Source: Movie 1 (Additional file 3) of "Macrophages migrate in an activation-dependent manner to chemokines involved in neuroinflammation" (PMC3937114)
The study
The authors grow macrophages from blood monocytes of healthy human donors, leave them unstimulated (M0) or activate them with IFN-gamma and LPS (M1) or IL-4 (M2), and test their movement, adhesion, receptors and cytoskeleton in response to attractants linked to neuroinflammation.

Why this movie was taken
It is the M0 example in a set of three (M0, M1, M2), all with the chemokine CXCL12 (listed at 30 ng/mL). Cells are in a TAXIScan chip, where two opposing chambers are joined by a migration path 260 µm long and 8 µm wide. Cells are loaded in one chamber and aligned at a start line; the chemokine is put in the opposite one. The caption places the cells under the horizontal line. Single panel; no fluorescent label is mentioned for this assay. The paper does not identify the dark-edged rectangles. Methods give one image every 30 s for 1 h at 37°C, but the file's frame count does not clearly match this, so the frame interval is uncertain. No clock or scale bar.

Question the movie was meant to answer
Do unstimulated macrophages change shape or position when CXCL12 is in the opposite chamber, and if so, how many, how far and in which direction?

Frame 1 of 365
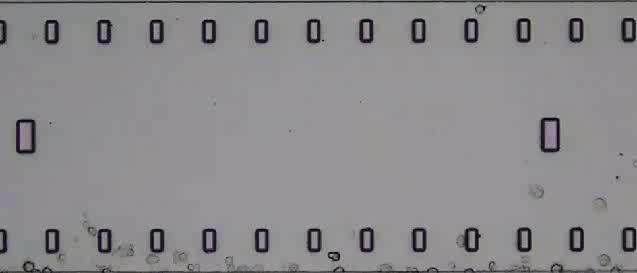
These are human monocyte-derived macrophages, left unpolarised (M0), facing a shallow path with CXCL12 loaded in the opposite chamber. In leukocytes generally, CXCL12 binds CXCR4, a Gi-coupled receptor. A difference in receptor occupancy across the cell biases PI3K and Rac signalling, so actin pushes out a leading edge up-gradient while myosin II retracts the rear. Macrophages are adhesive and usually slower than neutrophils, so a response may show as spreading or polarisation before any travel. The experiment asks whether resting cells do either.

At this starting point most macrophages are gathered along the lower boundary and between it and the nearest row of rectangles, which are probably chip supports. Most are roundish, with no convincing lamellipodium or shared orientation toward the chemokine. Many have faint outlines, perhaps because the 8 µm gap flattens them; a few have darker, sharper edges and may be rounder or less attached. The middle of the path is largely empty, but two rounded cells already sit beyond that row, and a cell-like body lies near the far boundary. Their positions could reflect loading as easily as earlier migration, so they are the baseline, not evidence of chemotaxis. The gradient itself is invisible.

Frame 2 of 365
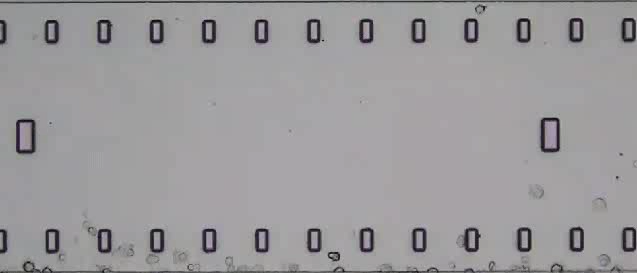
The macrophages have not visibly responded over this single frame step: the cells along the start line, the two already out in the path and the body near the far boundary all keep their positions and rounded outlines, and none has put out a protrusion toward the CXCL12 side. The path brightens evenly, which reflects lighting or exposure rather than the chemokine, which is invisible here.

This stillness says nothing yet about whether M0 cells can sense CXCL12. The file seems to hold each camera image for about three frames, which at one image every 30 s makes a frame roughly 10 s, so both frames may even show the same image. Adherent macrophages generally need minutes to build a leading edge and release their rear, so a cell already signalling through CXCR4 would look unchanged. Nor does so short a step tell us whether there is flow in the gap.

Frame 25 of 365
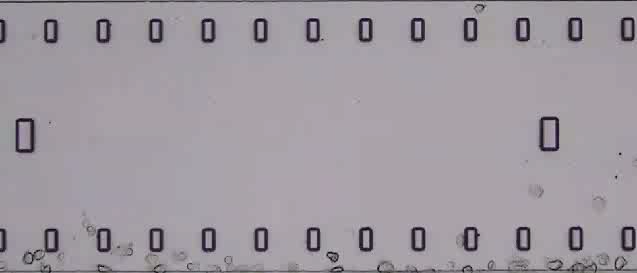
The first movement is at the start line: a few macrophages are edging from the loading chamber into the path, toward the CXCL12 side, within what is probably the first four minutes. Near one end a dark-edged cell moves in by about two-thirds of a diameter, and a second one emerges from the boundary behind it, draws level and stays in contact. Toward the other end, two more dark-edged cells come off the line; one flattens into an oval lying along the boundary rather than pointing up the gradient. This far exceeds the tiny shift of the supports.

The direction fits an early chemotactic response, but no leading edge or trailing rear is visible. The cells may be squeezing into the shallow gap with cortical protrusions too fine to resolve, or weakly attached cells may be pushed in by neighbours or a slight pressure difference. Local pushing remains possible even though the cells farther in stay put: they may simply be better anchored. Those cells, nearer the source, do not advance, so the response is so far confined to a minority at the entrance.

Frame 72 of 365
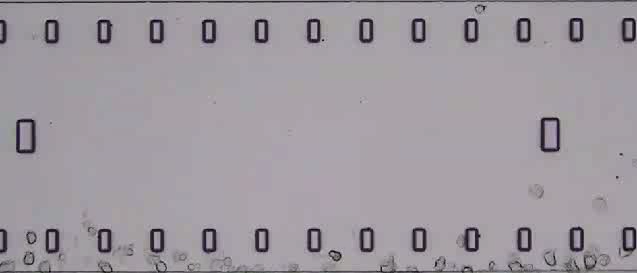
Several unstimulated macrophages now crawl in behind visible protrusions. In the pair near one end, one cell swings ahead of its partner and puts out a thin veil, then a short spike, toward the CXCL12 side. It becomes angular, detaches and advances between the first supports, ending about one and a half diameters farther in and compact again, while its partner hardly advances. Protrusion first and rear release afterwards is the order expected of actin-driven crawling, so passive pushing becomes unlikely for this cell. Over probably eight minutes its body gains about 17 µm, roughly 2 µm/min.

Toward the opposite end, the oval cell spreads a faint veil, loses most of its dark outline, then pulls together into an upright body slightly farther in. Another climbs from the line to the last visible support and flattens along its side, probably by adhering there. Other start-line cells become irregular, but few gain distance. The two cells deeper in the path remain round and still. The direction fits chemotaxis, but a crowd entering from one side can only disperse forward, so random motility is not excluded.

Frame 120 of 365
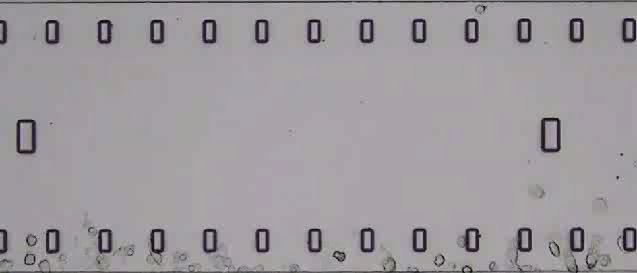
More unstimulated macrophages are entering the gap, but none travels beyond the first row of supports. The clearest is a dark-edged cell near the end of the start line opposite the first traveller. It lengthens along the axis pointing toward CXCL12 and moves in by somewhat less than its own length, then gains almost nothing over the last few frames. Its elongation suggests front-rear polarity, although confinement between neighbours could also shape it, and no lamellipodium is resolved.

A few neighbours shift or stretch toward the supports, and one at the far end comes to curve around a support's side, probably by adhering to it. Meanwhile, the first traveller has stopped and stays compact, with its partner just behind. These short advances and stalls suggest that protrusion is not sustained, or that adhesion holds the rear.

The two deeper macrophages still have not moved, although they presumably meet more CXCL12. Together this looks more like local exploration at the entrance than persistent chemotaxis, though a weak directional bias remains possible.

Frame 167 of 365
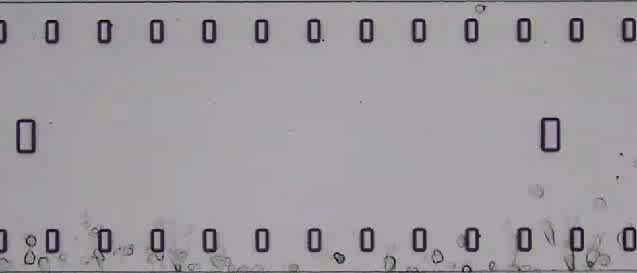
The strongest polarity so far appears in the unstimulated macrophage that had stalled at the end of the start line opposite the first traveller. It resumes its advance, moving most of its own length into the gap between two supports. Its outline narrows, rounds up again, then stays slender and pointed. A faint veil appears briefly at its CXCL12-facing end early on and again late in the interval, probably a thin lamella. This fits protrusion and adhesion at the front with myosin-driven narrowing of the body and rear, so its earlier stall was a pause.

A new dark-edged macrophage also comes off the boundary, two gaps in from the first traveller. Faint streaks fan out ahead of it, around a small round cell that was already there, so it probably spreads a thin front while its body stays at the line. Near the opposite end, two macrophages stretch along the sides of supports, each with a dark tail still at the start line and a faint veil ahead. The first traveller stays put while its partner stretches toward it until they touch or nearly so.

The two deeper macrophages remain still. Entrance cells can therefore polarise toward the source, but without a no-chemokine control this does not establish gradient sensing, and sustained migration is still absent.

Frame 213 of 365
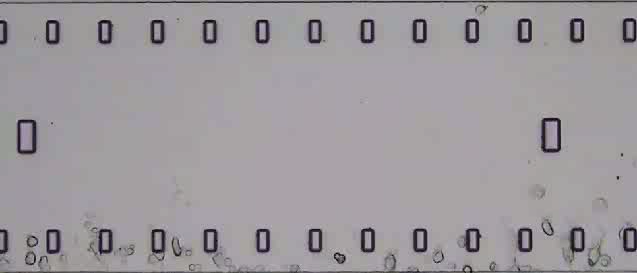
A long forward protrusion now reaches well beyond the first supports. Faint material that was probing just past the entrance, two gaps in from the first traveller, advances about 37 µm, or three diameters of a dark-edged cell, toward the CXCL12 side, and moves faster in the second half of the interval. Directly behind it, the dark-edged macrophage that had just left the line opens toward it in a V, becomes elongated and follows into the gap by about one diameter. A thin line briefly seems to join the two. The faint patches are therefore more probably the thin, ruffling front of this cell than a separate traveller, although so faint a structure cannot be traced throughout and a second, very flat cell remains possible.

At the opposite end, the slender polarised cell edges just past the support tops and shortens into an oval, consistent with its rear catching up. The first traveller's partner has withdrawn its extension.

The two deeper cells remain still, so responsiveness varies widely. A front that keeps advancing for several minutes strengthens the case for directional bias, but dispersal from the crowded entrance could also produce it.

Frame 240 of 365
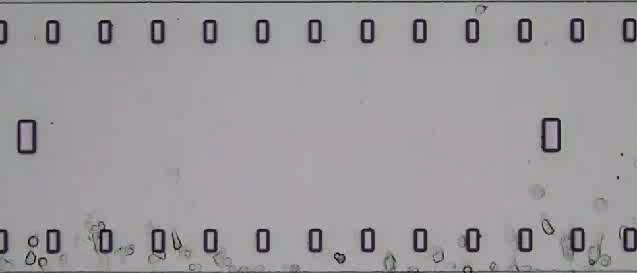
The long, faint front in the gap keeps creeping toward the CXCL12 side, but more slowly, gaining less than one cell diameter. A second faint patch holds its place to one side and nearer the entrance, as if the thin sheet had more than one tip. The dark-edged macrophage behind narrows to a pointed front and follows by less than half a diameter. This fits one cell whose thin front has outrun its body, although the link between them is too faint to see here and a separate flat cell is still possible.

At the entrance, macrophages clustered against the support near the first traveller sharpen into darker, lobed outlines, and one pushes a round lobe just past the support's CXCL12-facing end. They are probably squeezing or pulling themselves around it. The first traveller's partner stretches out again until it nearly touches the traveller, which stays put.

The oval cell at the opposite end and the two deeper macrophages also hold their places. Unstimulated cells thus keep protruding and reshaping, but the bodies move much less than their fronts.

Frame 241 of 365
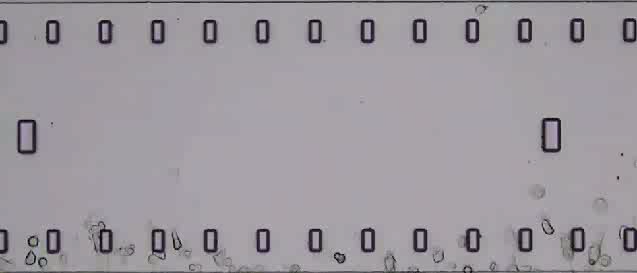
The unstimulated macrophages did not visibly move or change shape over this single step. The faint front keeps its place ahead of the pointed cell in the gap, the lobed cells around the neighbouring support hold their positions, and the oval cell, the first traveller and the two deeper macrophages remain still. The step is so short that it probably shows the same camera image again, so the stillness says nothing about whether the faint front has stopped advancing or responding to CXCL12.

Faint cell outlines soften here without any displacement, as the whole image changes slightly in tone. Part of the sharpening at the entrance in my last note, and of the gaps between the faint patches, may therefore be image quality. The forward displacement still stands, but the faint detail cannot settle whether the front belongs to the pointed cell or to a separate one.

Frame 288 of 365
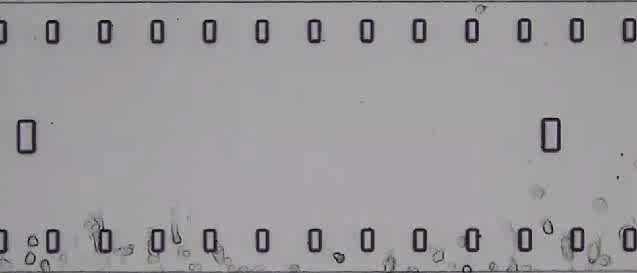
The faint front that had gone farthest toward CXCL12 now collapses back. It holds at first, drifts slightly, then retreats about 34 µm, roughly three cell diameters, most of it within what is probably three minutes. As it retreats it appears as a pale column and a side branch that both draw down toward the pointed macrophage, whose dark outline opens toward them. Meanwhile that cell's body moves forward by about half a diameter. A front shrinking while its body advances is what a withdrawn lamella would look like, and it makes a separate cell turning round less likely, though not excluded. The forward reach was not sustained and may have been exploratory; failed adhesion at the front or a fading gradient could also end it.

At the entrance, the lobed cells around the support near the first traveller lose their rounded bulge and spread into a thin, ruffled fan. One gap over, a macrophage beneath the next support extends a curved outline up its side, and another elongates beside a support farther along. The oval cell rounds up without advancing, and the two deeper cells stay put. Motility and shape change therefore continue, but without persistent travel toward CXCL12.

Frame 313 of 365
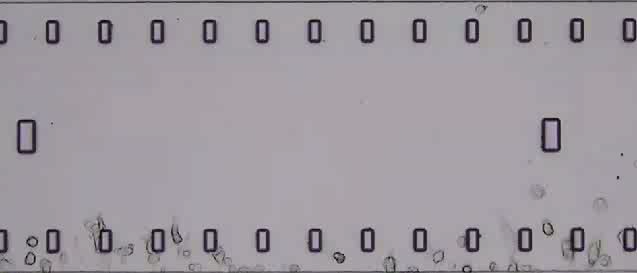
The unstimulated macrophages keep reshaping at the entrance, and no cell body gains distance. Among the lobed cells at the support, the broad, ruffled fan gives way to a slender finger past the support's CXCL12-facing end, which then holds its reach and narrows to a point. One cell has probably concentrated its actin-driven protrusion in a single front while its body stays anchored or wedged behind.

The faint front that had collapsed sinks farther, until it can hardly be told from the pointed cell's tip, which leaves that cell leaf-shaped. Its body does not slip back, so what is lost is the long front and not the ground the body gained. Near the oval cell, a faint, slanting veil that had shortened lengthens again beside a support. It probably belongs to the macrophage stretched along that support, whose dark tail is still at the start line.

The oval cell, the first traveller and the two deeper macrophages stay put. Fronts that form and withdraw while bodies hold still fit local exploration better than persistent chemotaxis.

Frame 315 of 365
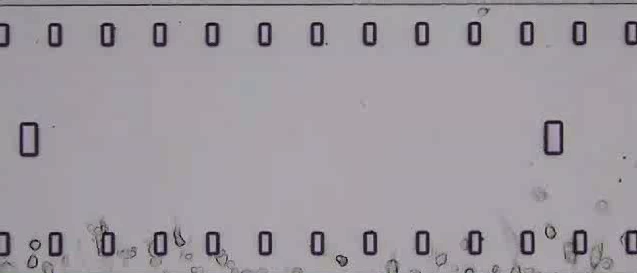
The unstimulated macrophages show no clear migration or reshaping over these two frames. The whole field shifts slightly, supports and specks included, so cell positions have to be read against the supports. By that measure, the oval cell, the first traveller and its partner, and the two deeper macrophages all stay put. At the entrance, the slender finger past its support keeps its reach, and the leaf-shaped cell in the next gap does not rebuild the long front it appears to have withdrawn.

The faint, slanting veil near the oval cell persists and shifts together with the supports, so it probably lies in the chip rather than being an optical or compression artefact. This modestly supports a very thin lamella of the macrophage stretched along that support, although it gains no convincing length. Such a short pause fits adhesion-limited crawling and adds nothing for or against CXCL12 sensing.

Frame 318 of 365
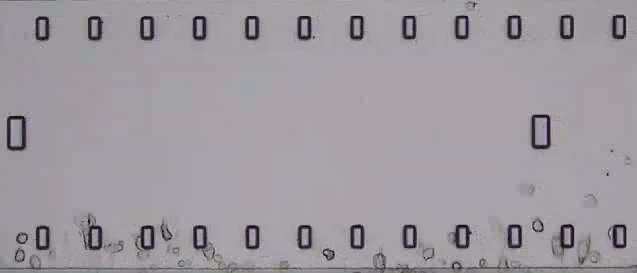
The unstimulated macrophages do not visibly crawl or reshape here; what jumps, in a single step, is the whole chip in the field of view. Cells and supports move together by the same amount, mostly sideways and a little toward the CXCL12 side, so none of this displacement is migration. Measured against the supports, the oval cell, the first traveller and its partner, the slender finger, the leaf-shaped cell and the two deeper macrophages all keep their places. A faint body newly visible beside the far-end specks came in with the shift, so it is not a new arrival. That adherent and rounder cells alike keep their spacing suggests the jolt did not dislodge them or drive noticeable flow through the gap.

The slanting veil near the oval cell dims and breaks up in that same step, as faint detail blurs. This is too abrupt to read as retraction, and it leaves my lamella interpretation less secure than I said last time.

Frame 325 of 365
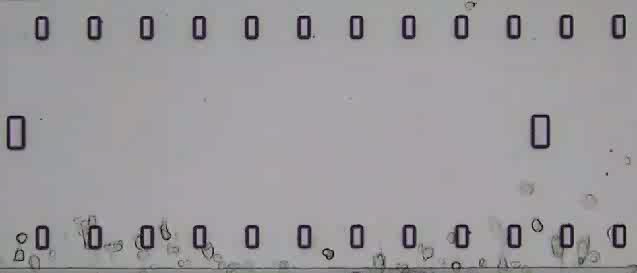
The unstimulated macrophages do not advance over these few frames. Measured against the supports, the first traveller and its partner, the leaf-shaped cell, the oval cell and the two deeper macrophages all hold their places. The slender finger past its support looks broader and blunter without reaching farther, and the partner looks more angular, but fine detail also sharpens across the field, so neither can be taken as new protrusion or as retraction.

The slanting veil near the oval cell is discernible again in its former place between the supports, so its fading last time was probably blurring rather than retraction. It could still be a thin, stationary lamella of the macrophage stretched along that support. That the cells keep their spacing after the jolt fits continued adhesion or wedging in the shallow gap. The interval is too brief to show that motility has ended, and it adds no travel toward CXCL12.

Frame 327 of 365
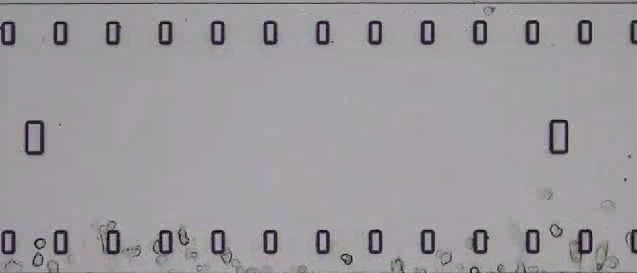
The unstimulated macrophages do not visibly crawl over these two frames. The whole chip jumps again, this time sideways and back from the CXCL12 side, so the apparent retreat is not reverse migration. Measured against the supports, the first traveller and its partner, the leaf-shaped cell, the oval cell, the two deeper macrophages and the body near the far boundary all keep their places. Start-line cells that look cut short have been cropped by the edge of the view.

One protrusion does look different: the blunt finger past its support now appears as a shorter, rounded lobe. Its cell may have begun to withdraw it, but the change coincides with the jump and a change in sharpness, so this is uncertain. The oval cell's outline gains a slight angle on one side, no larger than the flicker in fine detail. The slanting veil again travels with the supports, which fits a thin, stationary lamella. That cells keep their spacing through a second jolt supports adhesion or wedging in the gap, and adds nothing about CXCL12 sensing.

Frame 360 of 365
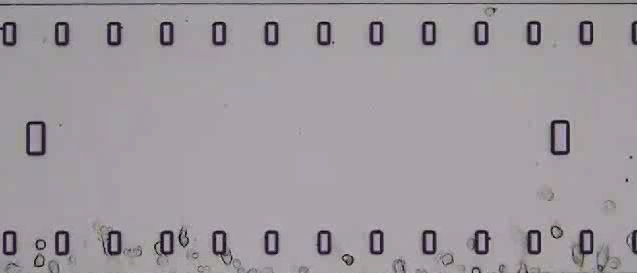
The unstimulated macrophages are still reshaping without travelling. At the support nearest the first traveller, the cell group gives up the small rounded lobe it held past the CXCL12-facing end. The lobe shrinks early in the interval, and the group then settles into a narrow, ruffled fan along the support's side, with a faint veil at its outer edge. One cell has probably withdrawn that front and kept protruding beside it while its body stays anchored, although overlapping neighbours make ownership uncertain. In mouse macrophages facing CSF-1, protrusions can point the right way and still give poor chemotaxis when they do not persist (PMC3261183), and here the switching brings no lasting gain.

One gap over, the curved outline hugging the next support stays in place, probably a cell spread along its wall. The leaf-shaped cell keeps its reach, and the first traveller, its partner, the oval cell and the two deeper macrophages hold their places relative to the supports. Near the end of the movie, protrusive activity thus persists in a few entrance cells, but the middle of the path remains empty.

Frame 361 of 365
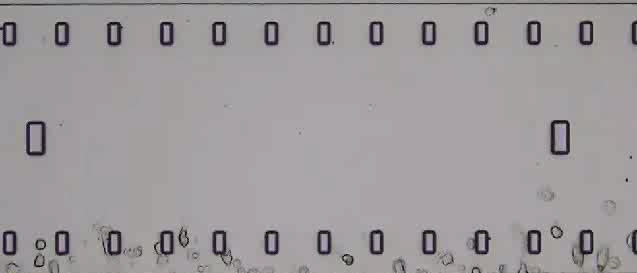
The unstimulated macrophages do not visibly crawl or reshape over this single step. Measured against the supports, the ruffled fan beside the support nearest the first traveller, the leaf-shaped cell, the first traveller and its partner, the oval cell and the two deeper macrophages all keep their places and outlines. The far-boundary body also stays where it was. The tone of the whole field changes slightly, including in the empty path, so small differences in the fan's faint veil and in the curved outline along the next support cannot be read as protrusion or retraction.

The step is probably too short to include a new camera image, so it does not show even a pause, and it does not mean that protrusive activity has ended. It adds no new evidence about CXCL12 sensing: the macrophages remain mostly at the entrance, and the middle of the path is still empty of visible cells.

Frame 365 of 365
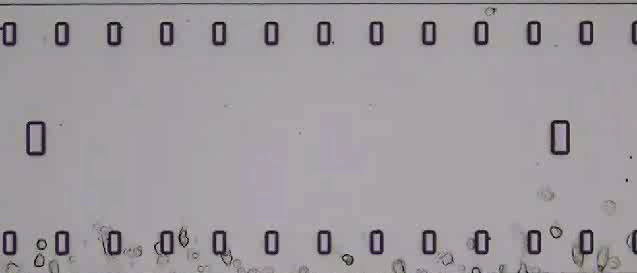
The unstimulated macrophages end the movie without further travel. Against the supports, the ruffled fan, the leaf-shaped cell, the first traveller and its partner, the oval cell and the two deeper macrophages hold their places and outlines. The faint patches appearing in the empty path are blocky compression, not thinly spread cells.

Over the whole movie, a minority of M0 cells polarised, squeezed between the first supports and extended or withdrew fronts, so their protrusive and contractile machinery works. Lasting gains of the bodies were about two to three cell diameters, in the first traveller, the oval cell, the leaf-shaped cell and the one that flattened against the last support. The longest reach, probably a thin front of the leaf-shaped cell, was withdrawn. No cell was seen crossing the path, and the deeper cells never advanced. This fits local exploration with at most a weak directional response. Low CXCR4 signalling, strong adhesion or a poor gradient could each explain it, and without a no-chemokine control, sensing remains unproven.

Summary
Crawling macrophages push out an actin-rich front, adhere, and contract the rear. In leukocytes generally, CXCL12 acting on CXCR4 can bias where that front forms. Here most unstimulated cells start rounded or faint at the entrance (frame 1). By frame 25 a few edge inward. By frame 72 one cell of a pair puts out a thin veil and spike, detaches and advances between the first supports at roughly 2 µm/min, then stops; near the other end, another flattens against the last support. By frames 120–213 a second dark-edged cell at the opposite end advances in bouts, elongating and then shortening into an oval just past the supports. From about frame 126 a third dark-edged cell enters. A very faint front ahead of it, probably its own lamella, reaches farthest around frames 228–250 and collapses back by frame 288, while the cell body itself keeps the ground it gained. From then to frame 360, cells near the supports exchange lobes, fingers and ruffled fans with no lasting gain. The jumps at frames 318 and 327 moved the whole chip, not the cells. Each camera image seems to be held for about three frames, so at one image every 30 s a frame is about 10 s and the movie about 1 h.

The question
Partly. Unstimulated macrophages do change shape and position, but only a minority: roughly ten reshape at the entrance, and at least four bodies clearly advance into the path. Their moves are toward CXCL12, but all stall near the first row of supports. If the two boundary lines mark the 260 µm path, their lasting gains are roughly 23–37 µm, two to three cell diameters; the faint front reached about 50 µm beyond its probable cell body before withdrawing. No cell is seen crossing, and the two deeper cells never advance. Frames 1, 72, 213 and 365 show the body movements best, with 167–288 showing the long reach and its withdrawal. In the companion movies with the same chemokine, many M2 cells elongate and travel past the supports, while M1 cells mostly stay at the line, so M0 lies between them and nearer M1. Whether CXCL12 caused the movement is not answered: there is no no-chemokine control, the gradient is invisible, and cells starting on one side disperse mainly forward.

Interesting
1. The longest reach was withdrawn while the body behind it moved up (frames 240–288). This could mean a protrusion that failed to persist, or a fading gradient. In mouse macrophages, directed but short-lived protrusions give poor chemotaxis (PMC3261183). I am fairly sure of the retreat but less sure that the front belongs to the dark cell, because it is so faint; a separate flat cell is possible. A membrane dye, a fluorescent gradient tracer and a uniform-CXCL12 control would test this.

2. The two cells already inside never moved, while some entrance cells did. They could be unresponsive, dying, strongly adherent or simply trapped. The stillness is clear; its cause is not. Viability dye, CXCR4 staining and a later, stronger attractant would separate these.

3. Protrusions repeatedly formed beside supports: cells stretched along several of them, and one group switched between lobes, a finger and fans (frames 42–360). Walls may guide or anchor macrophages, or cells may simply be squeezed there by crowding. I am fairly sure of the activity and unsure of any preference. Actin and adhesion reporters, sparser loading, and chips with altered coatings or support spacing would test it.

